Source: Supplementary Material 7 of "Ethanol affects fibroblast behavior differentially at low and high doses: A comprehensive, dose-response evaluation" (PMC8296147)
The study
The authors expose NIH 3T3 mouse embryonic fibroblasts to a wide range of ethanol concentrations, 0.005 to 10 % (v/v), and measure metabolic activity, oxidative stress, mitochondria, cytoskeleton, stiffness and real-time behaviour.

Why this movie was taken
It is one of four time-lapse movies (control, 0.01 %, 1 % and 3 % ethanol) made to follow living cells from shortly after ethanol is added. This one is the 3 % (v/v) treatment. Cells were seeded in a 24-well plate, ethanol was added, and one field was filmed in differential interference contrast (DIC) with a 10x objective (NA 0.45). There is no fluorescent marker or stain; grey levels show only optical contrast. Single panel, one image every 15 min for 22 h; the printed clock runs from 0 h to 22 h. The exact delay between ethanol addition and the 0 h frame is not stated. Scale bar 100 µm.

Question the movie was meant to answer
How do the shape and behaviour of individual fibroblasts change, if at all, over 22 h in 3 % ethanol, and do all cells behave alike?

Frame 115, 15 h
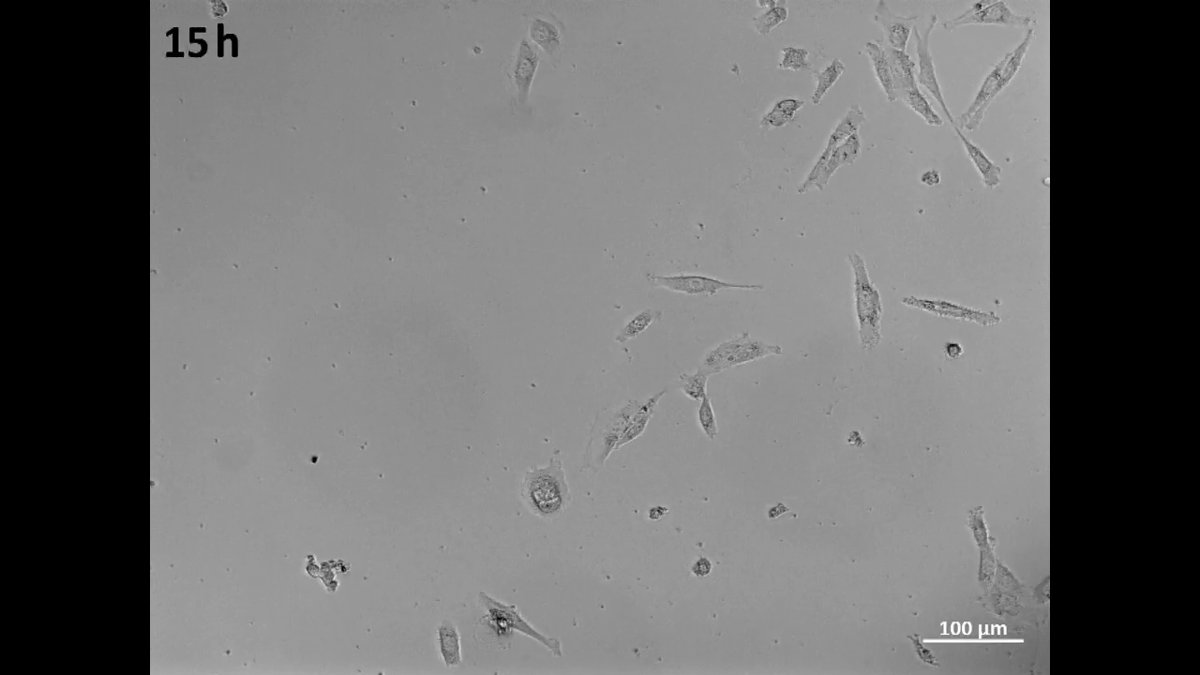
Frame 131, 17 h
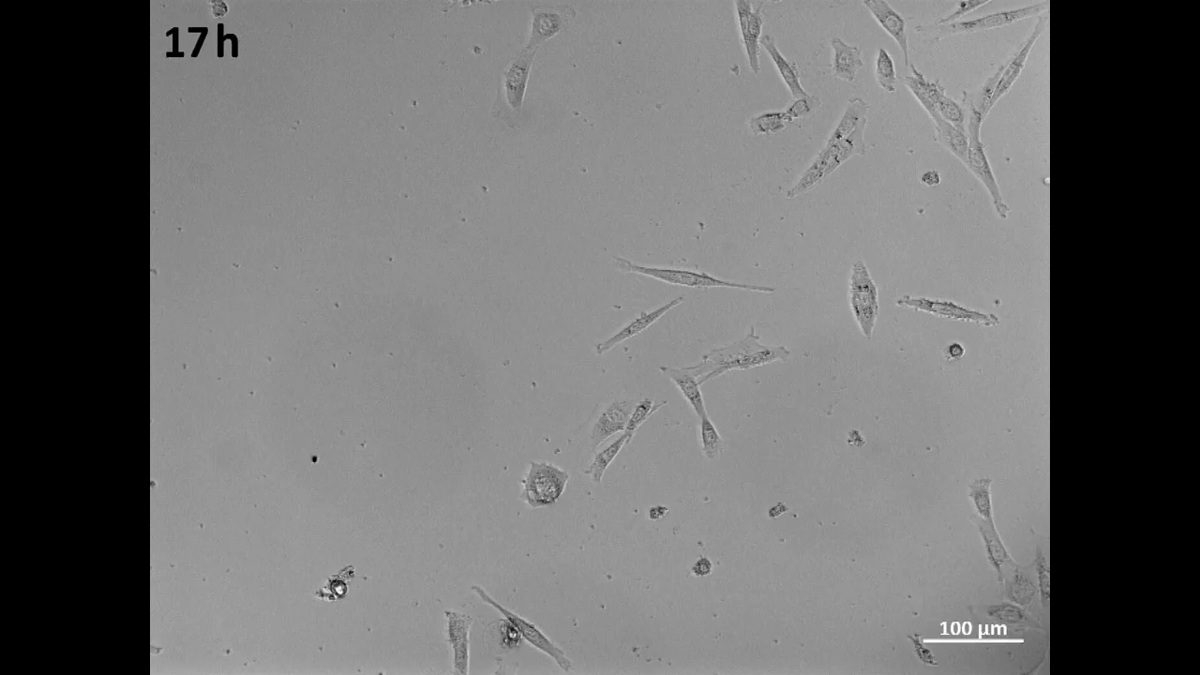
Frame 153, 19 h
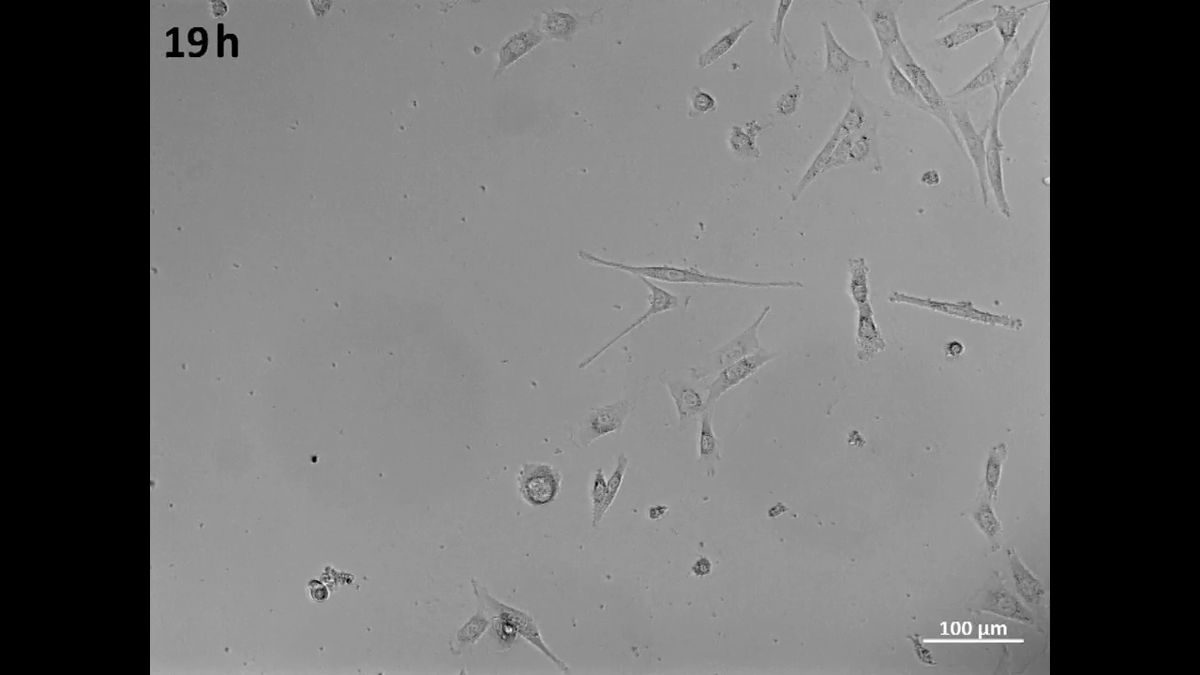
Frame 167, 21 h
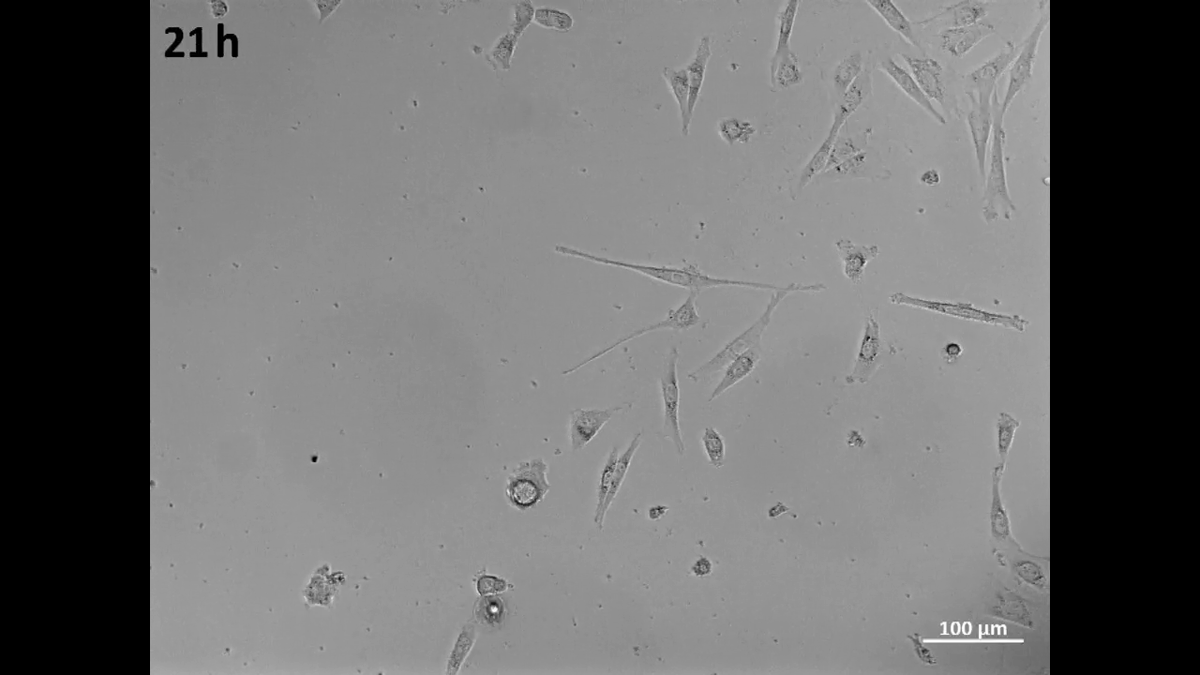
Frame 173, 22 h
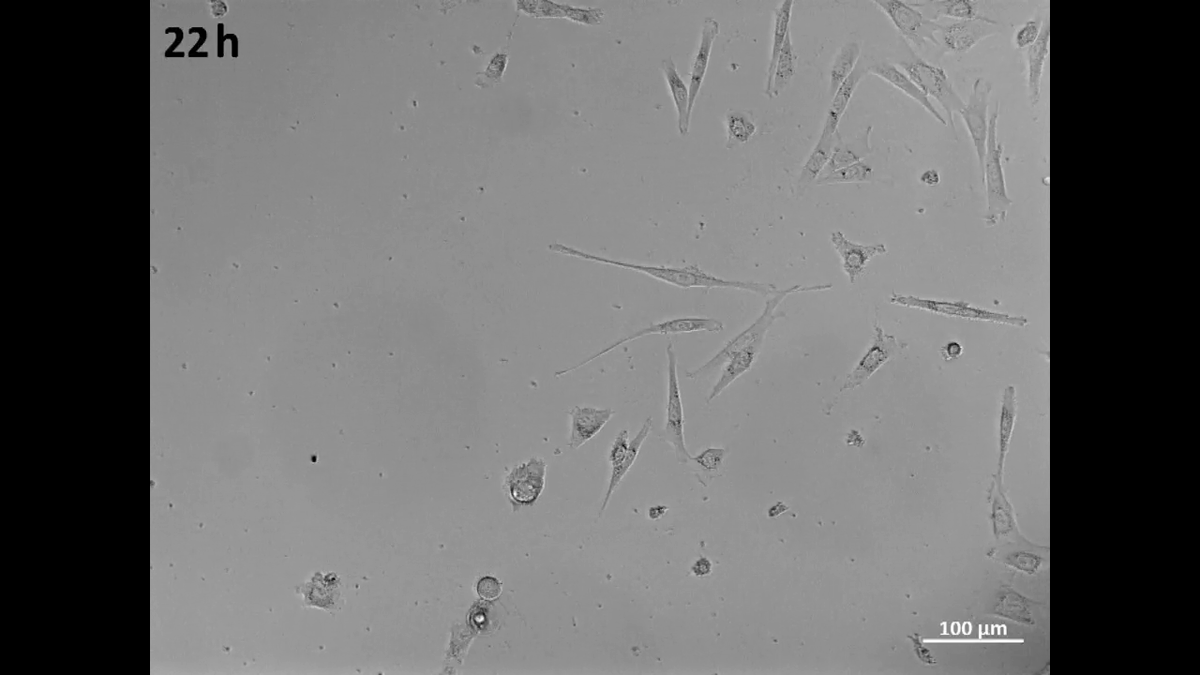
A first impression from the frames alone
The thin 'anchored tail' appears to advance outward as the cell body goes the other way. My notes called this a rear that fails to release. Comparing the process tip with fixed specks in the close-ups, the tip seems to move away from the body by very roughly 50 µm between frames 128 and 173, while the body gathers and moves in the opposite direction. A passively anchored tail should stay put or shorten. Inference: the process is actively growing, perhaps a microtubule-supported extension under low contractility, so the cell is pulled out at both ends. In other work, lowering Rho-kinase or myosin activity gives fibroblasts long thin processes. Control cells also make thin tails, so ethanol may not be the cause.

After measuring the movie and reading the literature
Fibroblast tail keeps growing after the cell reverses
A fibroblast in 3 % ethanol turned around, but its old front kept creeping outward for about four hours as a long thin process, and one untreated cell in the control movie did the same.

The reader's mechanism, a microtubule-supported process under low contractility, cannot be tested in label-free DIC, and no unbiased count of cells was made. What can be tested is whether the tip of this thin 'tail' really moves outward in 3 % ethanol. It does. With debris fixed to within 1-2 µm, the tip advances about 52 µm between frames 128 and 173, and enlarged frames agree. The process grows at its far end; it is not just drawn out by the departing body.

The history changes the meaning. From about frame 107 this cell was moving and extending to the lower left with a broad, fan-like tip, so the 'tail' is its old front. Around frames 139-153 the body gathers, protrudes toward the upper spindle and moves 45-50 µm away. The old front thins, nearly stalls for about an hour, then advances again by about 25 µm. Its speed is about 14 µm/h before the reversal and 7-9 µm/h averaged over the four hours after it. 'Rear that fails to release' is therefore wrong. 'Pulled out at both ends' is plausible but not shown.

Of six cells measured, tip and nucleus moved in opposite directions in three: this cell, the neighbouring 3 % spindle (right tip +40 µm, nucleus 22 µm the other way, frames 121-153) and one control cell. In the control, the tip moved 22.5 µm outward in frames 69-91, about 8 µm/h, while the nucleus moved about 32 µm away. The other three, in 0.01 % and 1 %, do not show it clearly, although tips extend, and one further 1 % tail was almost still. So ethanol is not required, and no statement on dose or frequency is justified. All cells were picked by eye.

Measurements against the reading: segmentation and one high threshold lost the faint end, frame 145 failed in the last tracking, and its blank band was not clean. These do not undo the advance, which three thresholds and the eye agree on.

The source paper scores shrinking, recovery, death and timing only; its supplements add nothing here. The nearest paper opened, PMC7463699, shows fibroblasts protruding at both poles or from the former rear after FAK loss, with two edges early in controls. This is a clear but ordinary example of two-ended fibroblast behaviour: real, and of low interest.

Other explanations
1) Anchored rear that fails to release: fits only the stall at 141-151; the tip then moves about 25 µm outward. About 3 %.
2) A faint existing end becoming visible with focus change: unlikely; the advance is progressive, three thresholds agree and the tip shows fans. No independent focus score was run. About 2 %.
3) Field drift: excluded for a 50 µm shift.
4) Swing or straightening of a bent process: the process bends as the body drops late on, but the tip moves along its own axis. About 2 %.
5) Reader's idea, low contractility with microtubule support: the needed tests (tubulin, paxillin, phospho-myosin, nocodazole, myosin inhibition) cannot be run on DIC. Against a need for ethanol: one control cell does the same. The paper reports softening up to 1 % but stiffening above 1 % (its AFM values given are at 5 and 10 %, not 3 %), which gives no support. About 8 %.

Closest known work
PMC7463699 (opened, passages): spreading Rat2 fibroblasts. FAK-depleted cells protrude at both poles at once and become bipolar and elongated; some that cannot retract the tail halt the front and protrude again from the original trailing edge, lengthening further. Controls first set up two distal protruding edges. Same: two-ended extension, and growth at the end opposite to travel. Different: FAK knockdown or early spreading, not ethanol; here the growing end is the former front. Left as new: only that the former front slowed to about half speed, stalled and resumed in this one treated cell, with a similar control cell.
PMC10881163 (not opened, abstract only): fibroblasts migrate with transient protrusions and abrupt retraction of a narrow trailing edge.
PMC7380942 (not opened, abstract only): Rho/Rac waves at leading and trailing edges, a possible mechanism.
Long processes under Rho-kinase or myosin inhibition are background knowledge; no paper testing this was opened.

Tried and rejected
Not possible here: molecular tests and drug tests. Not done: an unbiased count of such cells in every movie, or a focus score per frame. Automatic segmentation picked the neighbouring spindle early, merged two cells later and cut the faint end; not used. Wide-band tip detection failed or disagreed between thresholds in the control, 0.01 % top and parts of 1 %; the control was then re-measured in a narrow band, where three thresholds agree. Control specks: two stayed within 1 px, one dark object shifted up to 5 px and two matches were too poor to use. Over-bright sheets were replaced by a check. Searches on ethanol with NIH 3T3 protrusion and on tail growth under low contractility gave no direct match in titles or abstracts.

